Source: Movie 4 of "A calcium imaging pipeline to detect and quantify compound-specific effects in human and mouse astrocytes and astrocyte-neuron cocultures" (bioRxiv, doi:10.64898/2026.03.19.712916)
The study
The authors record calcium signals in cultured mouse and human astrocytes, with or without neurons, and use event-detection software to measure how compounds and a disease model alter them.

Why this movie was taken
It belongs to a simplified Alzheimer's disease model. Mouse hippocampal astrocyte-neuron cocultures were given 25 nM recombinant human Tau oligomers, and both cell types were imaged together by widefield microscopy (40x air objective, 37°C). Astrocytes (magenta) and neurons (green) each express a calcium indicator that brightens when calcium rises: a membrane-targeted one under the GFAP promoter in astrocytes, another under the synapsin promoter in neurons. Two indicator pairings were used (GCaMP6f with jRCaMP1a, or jRGECO with GCaMP6f); which one is shown is not stated. Panels: merge (left), astrocytes (middle), neurons (right). The label at top left reads "Baseline" in the first part and "Tau" in the later part; the Tau recordings were made four hours after treatment. Dual-colour frames were taken every 500 ms; playback speed is not stated and no clock is printed. Scale bar 100 µm.

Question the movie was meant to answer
Does calcium activity in astrocytes or in neurons differ between the baseline and Tau recordings, and if so, how?

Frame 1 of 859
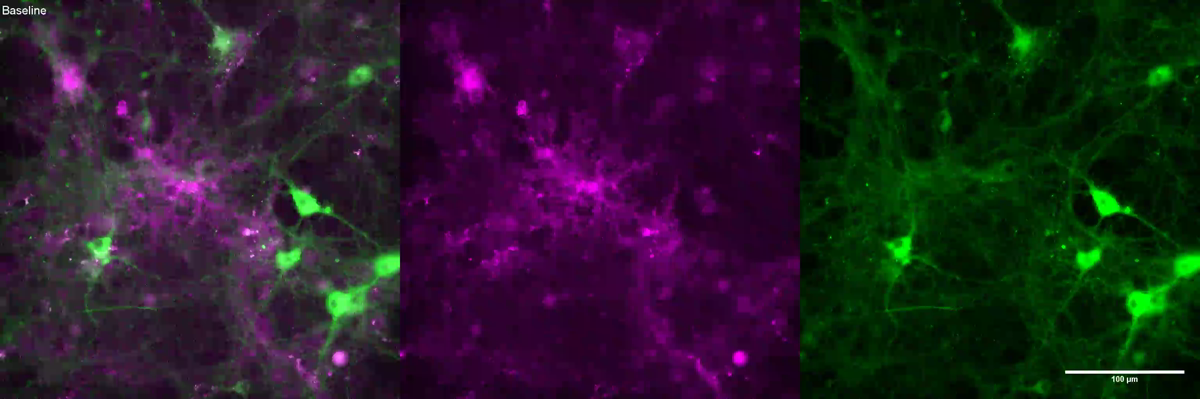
Two cell types that work as partners share this hippocampal coculture. Neurons fire action potentials, and calcium enters through voltage-gated channels and glutamate receptors, so their synapsin-driven indicator should rise within a fraction of a second and decay over about a second or more. Astrocytes do not spike. In other preparations their calcium comes from IP3-triggered store release and from entry across the membrane, often in fine processes, lasting seconds and sometimes following transmitter release. Sampling every 500 ms can follow these events but merges the spikes within a burst.

The culture is in its baseline state, before Tau oligomers. One astrocyte near the centre spreads a bushy arbor, its membrane-targeted indicator outlining fine branches among the neurites. Around it lie several neurons with bright somata and tapering processes running through a dense neurite mesh. Some somata contain a small darker spot, probably a nucleus or nucleolus from which the indicator is largely excluded.

Brightness here mixes calcium with indicator expression and cell thickness, so a bright soma need not be firing; only changes over time will show activity. The test is whether, four hours after Tau, either cell type signals more, less or in a different pattern. Extracellular Tau oligomers are reported elsewhere to disturb synapses and astrocyte signalling.

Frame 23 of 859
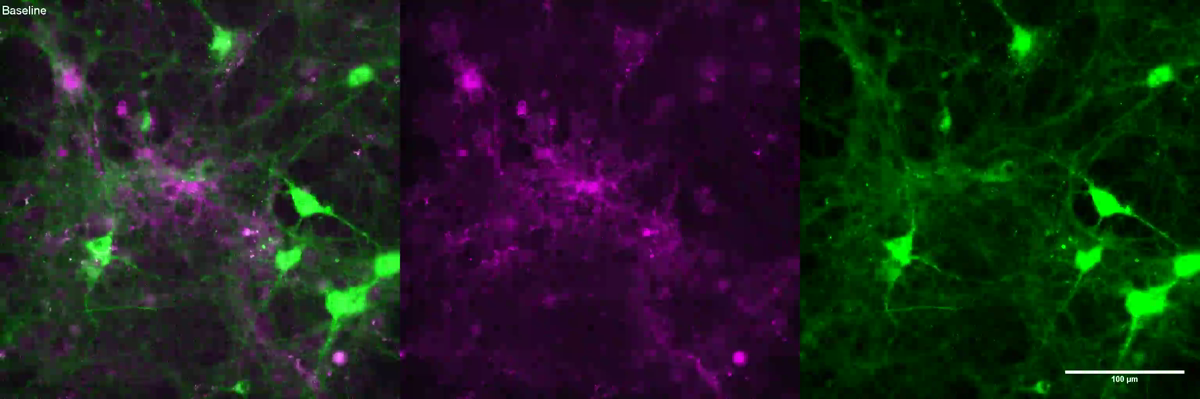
The neurons have fired together in what is probably a network burst. They stay near their resting level at first, then between frames 12 and 16 calcium rises in somata across the whole field. By frame 19 their dendrites and the neurite mesh, including strands crossing the central astrocyte's arbor, have brightened too. If each movie frame is one 500 ms sample, the onset takes at most about 2 s. By now the neurites are dimming while several somata remain high, as expected if thin processes clear calcium faster than large cell bodies. Recurrent glutamatergic excitation commonly drives such bursts in hippocampal cultures, though synaptic dependence is not tested here. The dark spots in the somata fade during the rise, through nuclear signal or display saturation.

The central astrocyte shows no arbor-wide rise, and its background falls steadily from the first frame, as bleaching would produce. Beside it, though, a thin astrocyte process to the left of the arbor lights along roughly 50 µm from about frame 19, within 2 s of the burst. A local response to burst-released transmitter is possible, but one event could equally be chance.

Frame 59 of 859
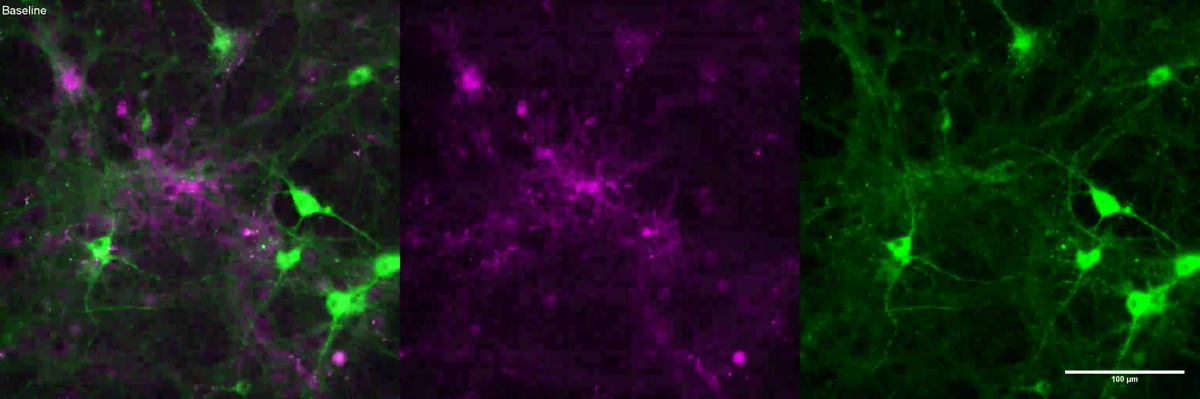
The neurons recover and fire together again, while the astrocyte signals locally. Neuronal calcium falls through frame 47, and the dark spot returns in the large lower-right soma, consistent with calcium being pumped out and stored. By frame 53 somata and neurites across the field are bright again, and by 59 they are dimming. The bursts start roughly 35 frames apart, about 17 s at one sample per frame; one interval cannot show a rhythm.

Two patches of the central arbor flare independently. Fine branches on its upper side are bright at frame 29 and back down by 35. A spot on its left side is raised at 41 and 47, and gone by 53. Neither spreads through the arbor, as expected of astrocyte microdomains, where calcium probably enters across the membrane or leaves local stores. The first flare follows the neuronal burst by several seconds and could be a delayed response, but the second precedes the next visible burst, so spontaneous activity fits too.

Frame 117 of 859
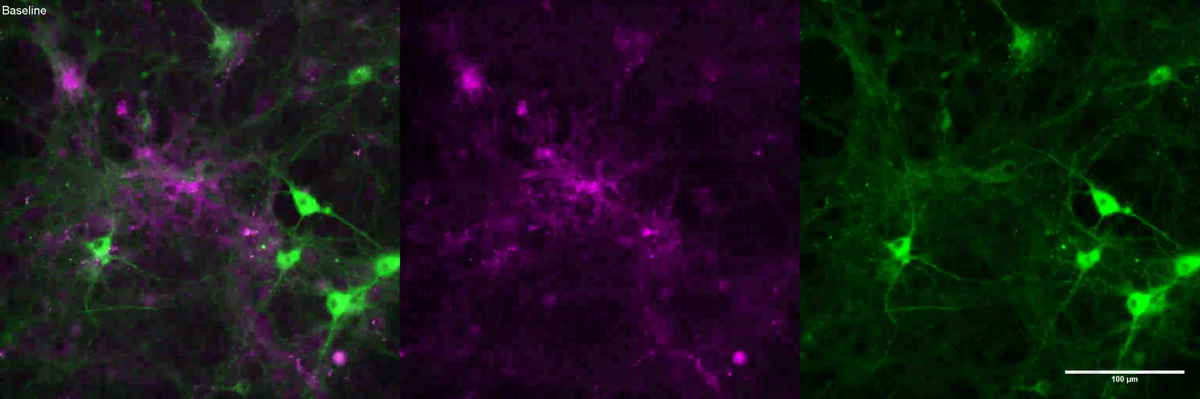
The neurons stay in a long quiet phase after their second burst, while the astrocytes keep producing small local calcium signals. Neuronal calcium falls fastest at first: by frame 78 somata and neurites have dimmed, and the dark spot has returned in the triangular soma beside the arbor. Little changes after about frame 88, as expected once pumps and exchangers have returned calcium close to rest. No new field-wide burst appears through frame 117, about 32 s after the second burst at one sample per frame. The earlier 17 s gap was therefore not a fixed period, although a brief or weak burst could have been missed.

In the astrocyte channel, a spot above the central arbor is bright at frame 98 and gone by 107, when a separate patch near the lower-right neurons is raised; that patch fades by 117. These occur without a visible neuronal burst, which favours locally generated microdomain activity, though sparse synaptic release could still contribute.

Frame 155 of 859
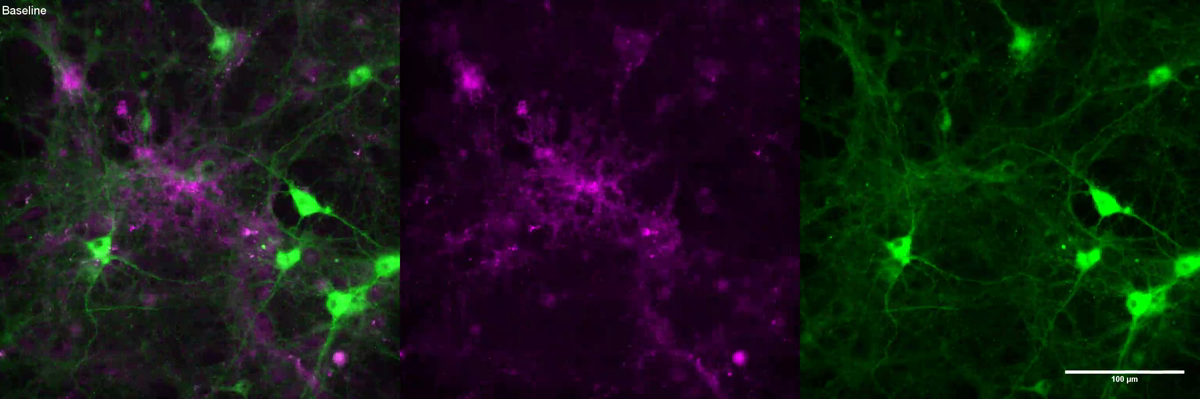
The neurons end their quiet phase with a third field-wide burst, then rise again more weakly. Calcium jumps in somata and neurites together by frame 119, filling the dark spots, and is still high at 123. It has largely fallen by 130 and settles near rest from 136 to 149. At 155 every large soma rises again, by roughly half as much as before, and the neurites by about 12% against 25% at 119, so this is a weaker burst. At one sample per frame, the gaps are about 33 s and then 18 s, so bursting is irregular, or paced near 18 s with a cycle missing.

The astrocytes answer the third burst with several local signals. A process to the lower left of the arbor lights from 121, a patch on its upper left from 123, and strands along its left side by 125, all gone by about 131. They come 1–4 s after the neurons rise, so released transmitter could have triggered them. An upper branch lights at 141–153 while the neurons are quiet, again favouring some spontaneous activity. The arbor as a whole does not follow the bursts.

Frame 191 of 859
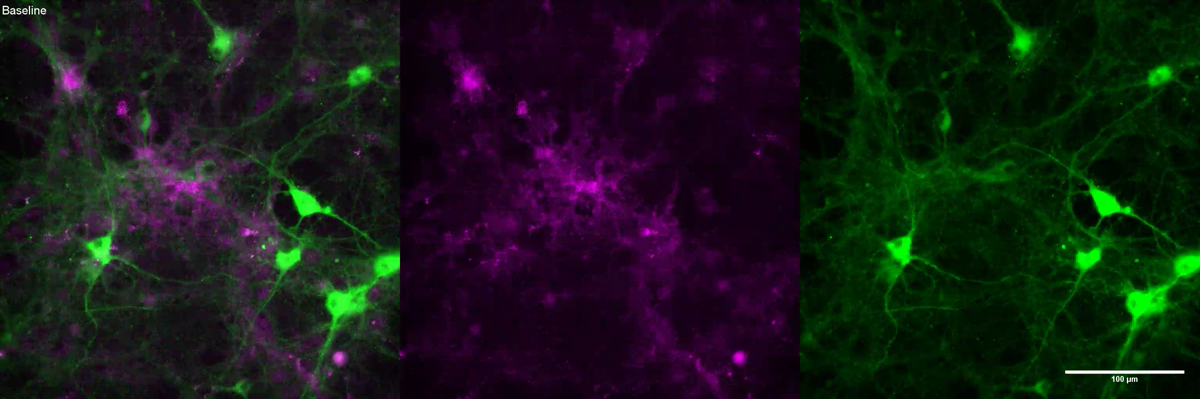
The neuronal network recovers and fires again, while one astrocyte branch produces the clearest spreading signal so far. Neuronal calcium is lower by frame 161, with the triangular soma's dark spot back, and stays near rest through 185. By 191 somata and neurites have risen together and the dark spots in both large somata are mostly filled, a stronger state than the one sampled at 155. The last two gaps are both about 18 s at one sample per frame, like the first, and the long one was about twice that. Bursting may therefore be less irregular than it looked, perhaps paced by recovery of transmitter stores and excitability, with one cycle skipped.

On the arbor's upper side, an astrocyte spot lights at 161; by 167 the signal fills a forked process leading toward the arbor's centre, and by 173 it is gone. Such spread could reflect IP3-driven store release travelling along a branch. It follows the rise seen at 155 by a few seconds, so neuronal triggering is possible but unproven. The wider arbor does not join in, nor rise with the burst at 191.

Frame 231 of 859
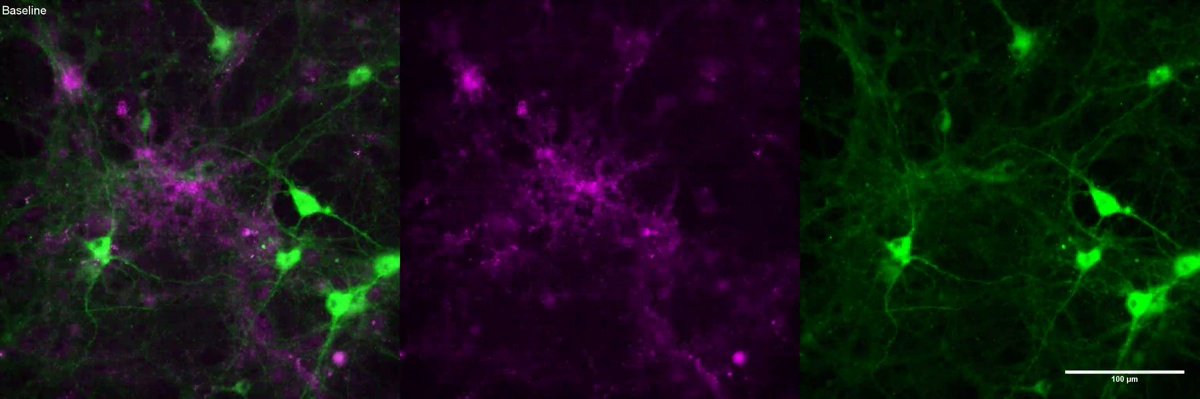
The neurons complete another cycle of recovery and firing, while an astrocyte branch again carries a spreading calcium signal. Neuronal calcium falls quickly after the burst: the dark spot is back in the large lower-right soma by frame 198 and in the triangular soma by 204, and both cells stay near rest through 224. At 231 somata and neurites are caught rising, filling the triangular soma's spot but not yet the larger cell's. At one sample per frame this gap is about 20 s, so most intervals cluster at 18–20 s, supporting a loosely paced network.

Astrocyte processes below and to the left of the arbor light at 195–198, about 2 s after the burst, and are largely gone by 204. A spot then lights at 204 near the tip of the arbor's upper-right branch, which points toward the triangular neuron, occupies a stretch closer to the arbor's centre at 211, and is nearly gone by 218. This inward spread fits regenerative IP3-driven store release. Like the event at 161–167, it follows a neuronal rise by seconds, making delayed triggering more plausible, though the earlier quiet-phase flares show that it is not required.

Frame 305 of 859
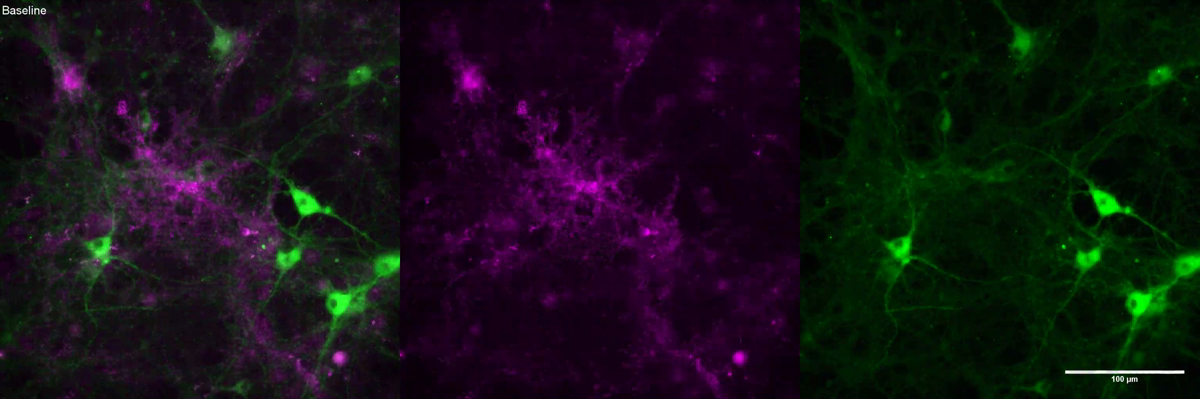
The neurons return to rest and stay there until the last moment of this interval, while the astrocyte's microdomains grow larger without them. Neuronal calcium falls back by frame 243, and every soma and the neurite mesh then stay flat until 303, about 36 s at one sample per frame. That is about twice the usual gap, like the long one before 119, so the network may again have skipped a cycle. At 305 the triangular soma and several others begin to brighten, probably the start of another burst.

In the central astrocyte, a signal lights on the arbor's left edge at 249 and moves along its lower-left rim until about 257, covering some 60 µm, while a branch on the upper left lights separately. By 265 the forked process on the upper side fills, the same one that lit at 161–167. Smaller patches follow above the arbor at 280, along the lower-right fringe at 291–293, and on the upper-left branch at 299. These signals arise 8–33 s after the last burst, which strengthens the case for local store release or membrane entry that needs no network burst, although unsynchronised transmitter release could contribute.

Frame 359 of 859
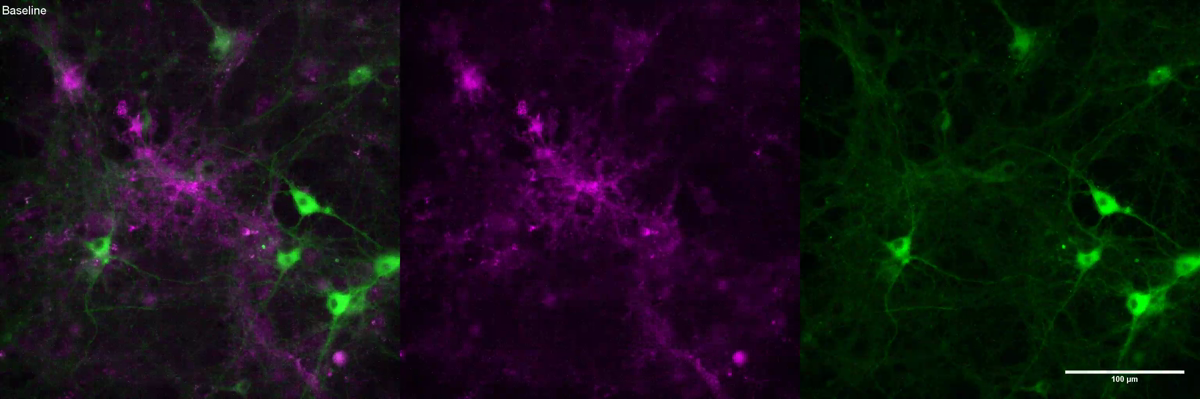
The neurons fire together at frame 307, and within a few seconds astrocyte processes in several parts of the field light up, the broadest astrocyte response so far. Somata rise by roughly 25–40% and neurites by about 20%, the dark spots fill, and both fall back by about 320. The burst comes 37 s after the last at one sample per frame, so bursting continues after a skipped cycle.

Astrocyte signals then appear to the right of the arbor's centre and beside the triangular neuron at about 309–311, at the field's left edge from 313 and along its top edge at 315–319. A process running down past the lower-right neurons first lights in a side branch at 315, fills along roughly 80 µm by 317–319, peaks by 323 and is dim by 327. That is 4–9 s after the burst. Glutamate acting through metabotropic receptors and IP3-driven store release would fit this delay and the spread along the process, though neither is tested here. Smaller flares follow on fine branches at 325–347. At 359 a patch lights on the upper-left branch, about 26 s after the burst, so local activity also continues without one.

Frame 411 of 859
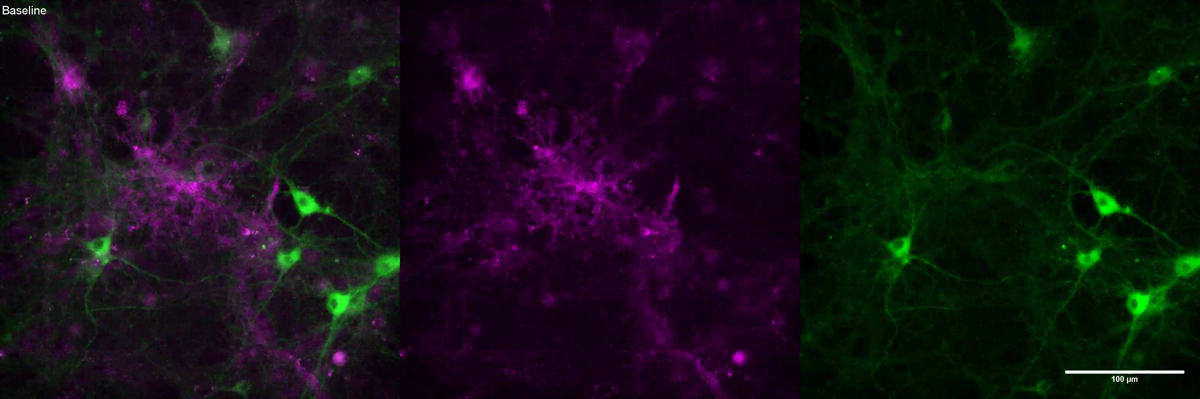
The neurons fire together again at frame 361, about 27 s after their last burst at one sample per frame, and the astrocyte carries its longest branch-to-branch signal so far. Somata rise by roughly 30–38% and neurites by about 14%, then settle by about 371 and stay quiet to 411, with their dark spots back.

The astrocyte signal starts first. The patch already lit on the arbor's upper-left branch at 359 runs inward to a branch point by 363–367, then out along the forked upper process, reaching its end by 371. That is some 60 µm in about 6 s, near 10 µm/s, as expected if IP3-driven store release is relayed along branches. Because it began before the neurons rose, the burst did not start it, although released glutamate could have helped it travel. A separate patch below the centre lights with the burst at 361 and is gone by about 367, and a strand further left lights at 369–371.

Patches then flare in turn on the arbor's lower-left side at 379–387 and its right fringe at 385. A process beside the triangular neuron lights progressively at 403–411, over 20 s after the burst, so these need no network firing.

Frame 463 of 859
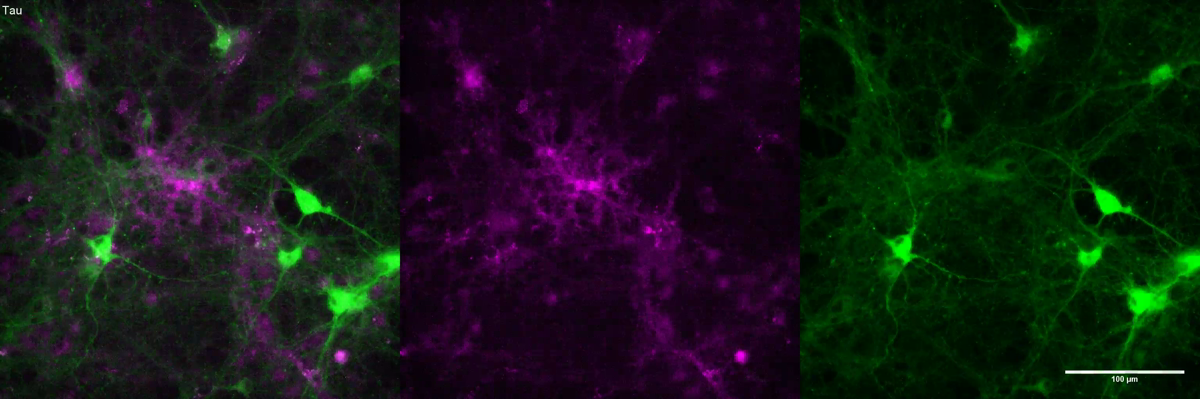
The baseline recording ends with another burst and a strong astrocyte response, and the four-hour recording opens with the neurons already active. At frame 413 somata rise by 30–39% and neurites by about 15%, 26 s after the last burst at one sample per frame; this is the ninth burst of baseline. By 415 fine branches at the arbor's lower-right tip light, the signal moves inward along some 65 µm by 419–421, and another branch cluster flares above the centre at 423–425. Burst-released glutamate could have triggered this, though the neighbouring process was already active at 411.

The cut to the Tau recording falls between 429 and 431, so changes across it are not fast responses. At 431 neuronal calcium is already high. It decays over about 7 s to a flat plateau by 445–463, so the recording probably opens just after a burst, with no sustained firing behind it. That plateau exceeds late baseline but lies close to the level at the start of baseline. Brightness lost during the first recording through bleaching or settling calcium seems to have been restored, so raised resting calcium under Tau is not shown.

Astrocyte flares between 431 and 463 are small, as beside the triangular neuron at 435.

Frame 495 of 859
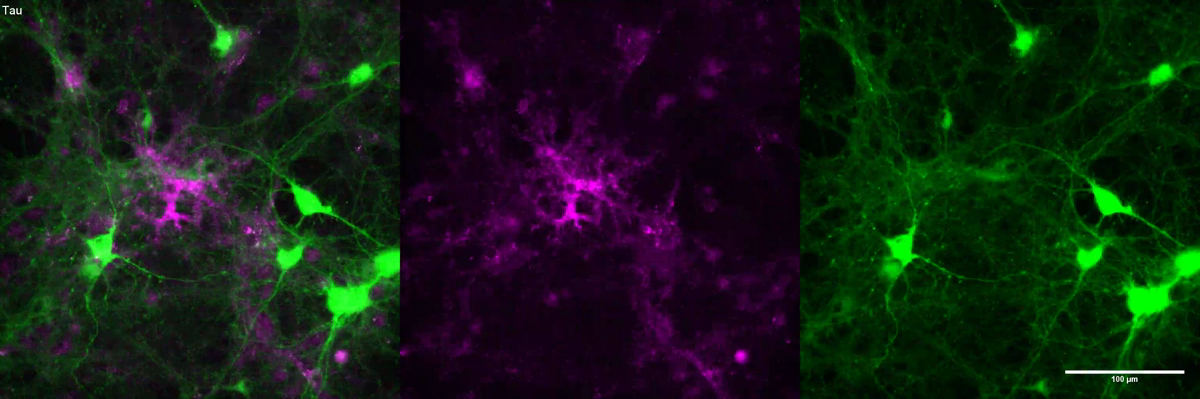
Four hours into Tau treatment the neurons still fire strong synchronous bursts, and the central astrocyte begins a large signal slightly ahead of one. Calcium jumps across the field at frame 465, in somata by 26–67% and in neurites by about a third, as strongly as the first baseline bursts. It falls back by about 475, stays flat through 493, then jumps again at 495. At one sample per frame the gaps are about 17 and 15 s, a little shorter than any at baseline. Somata and neurites are steady between bursts, which argues against continuous firing.

Small astrocyte patches at the arbor's upper-left edge and to its lower left light at 469–471, 2–3 s after the first burst. A stronger signal follows. Calcium creeps up in the arbor's centre from about 489 to 493 while the neurons are still at rest. At 495 the centre brightens further, and a thick forked branch below it lights over roughly 40 µm. The astrocyte signal therefore seems to start locally 1–3 s before the burst, although glutamate from the burst could have helped ignite the fork. Astrocyte-to-neuron signalling is possible too, but one event cannot separate it from coincidence or be attributed to Tau.

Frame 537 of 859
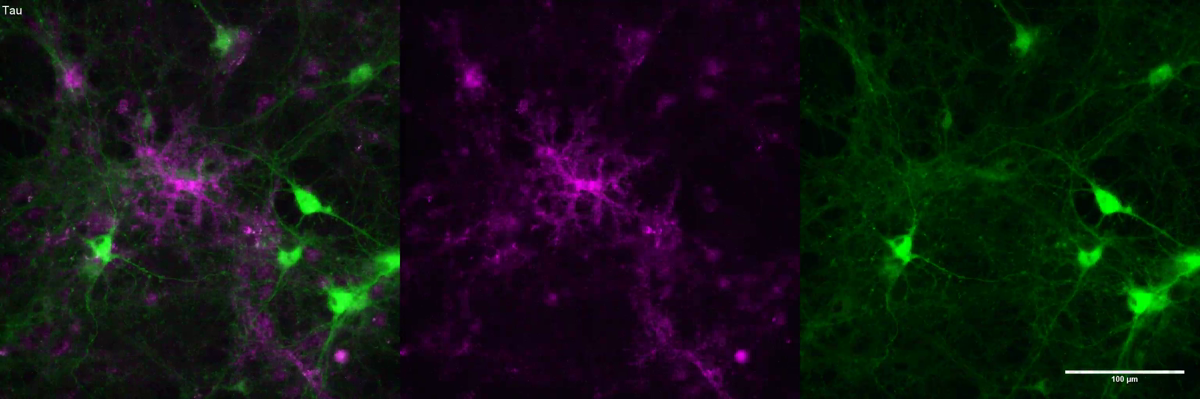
The astrocyte turns its flare into the first signal to involve much of its arbor, and the neurons fire again before it has faded. From the centre and lower fork at frame 495, calcium enters the upper-left branch by 497–499, the right and upper branches by 501–505, and a knob at the arbor's top by 509, while the fork fades. Travel of roughly 75 µm in about 7 s, near 10 µm/s at one sample per frame, fits IP3-driven store release relayed along branches. The process beside the triangular neuron lights at 497–501. The long process near the lower-right neurons, active at 323 in baseline, lights at 505–513, perhaps through gap junctions, released ATP or independently. Both large signals fade by about 519, and the astrocytes are quiet through 537.

Neuronal calcium falls after 495, then rises in every large soma at 511, by 13–39%, but by only about 4% in the neurites: a weaker burst after 8 s, the shortest gap so far. The large lower-right soma then regains its dark spot.

The astrocyte's centre was already brightening before 495, so the burst may have amplified the wave without starting it. One such wave cannot establish a Tau effect.

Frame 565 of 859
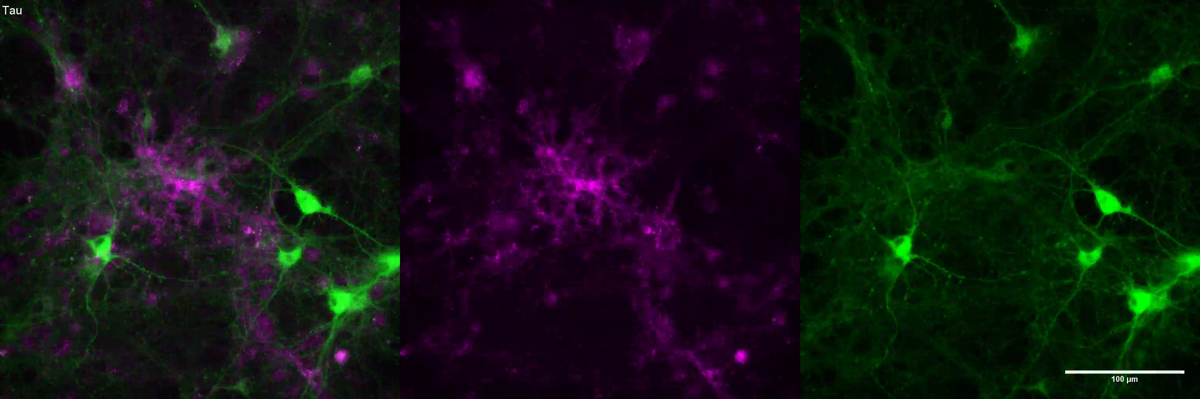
The neurons fire together again, but this time the astrocyte answers at most locally. Calcium rises in somata and neurites at frame 539, by 25–60% and about 23%, filling the dark spot in the large lower-right soma. Half of the rise is lost within about 3 s, and by 551 the spot is back. The neurites then stay dim through 565. At one sample per frame this burst comes 14 s after the weaker one at 511. The intervals since the cut are about 17, 15, 8 and 14 s, all shorter than the 18–37 s of baseline, so the network seems to be firing more often, although four gaps are few.

To the left of the central astrocyte, a strand lights at 545–547. A branch on the arbor's left side and a curved process to its lower left follow at 547–551 and are dim by 556. Their delay of 3–6 s would suit glutamate-triggered IP3 release, but similar flares arose during neuronal quiet at baseline. The arbor-wide signal is not repeated, so network firing does not reliably trigger it; store filling or local excitability may decide.

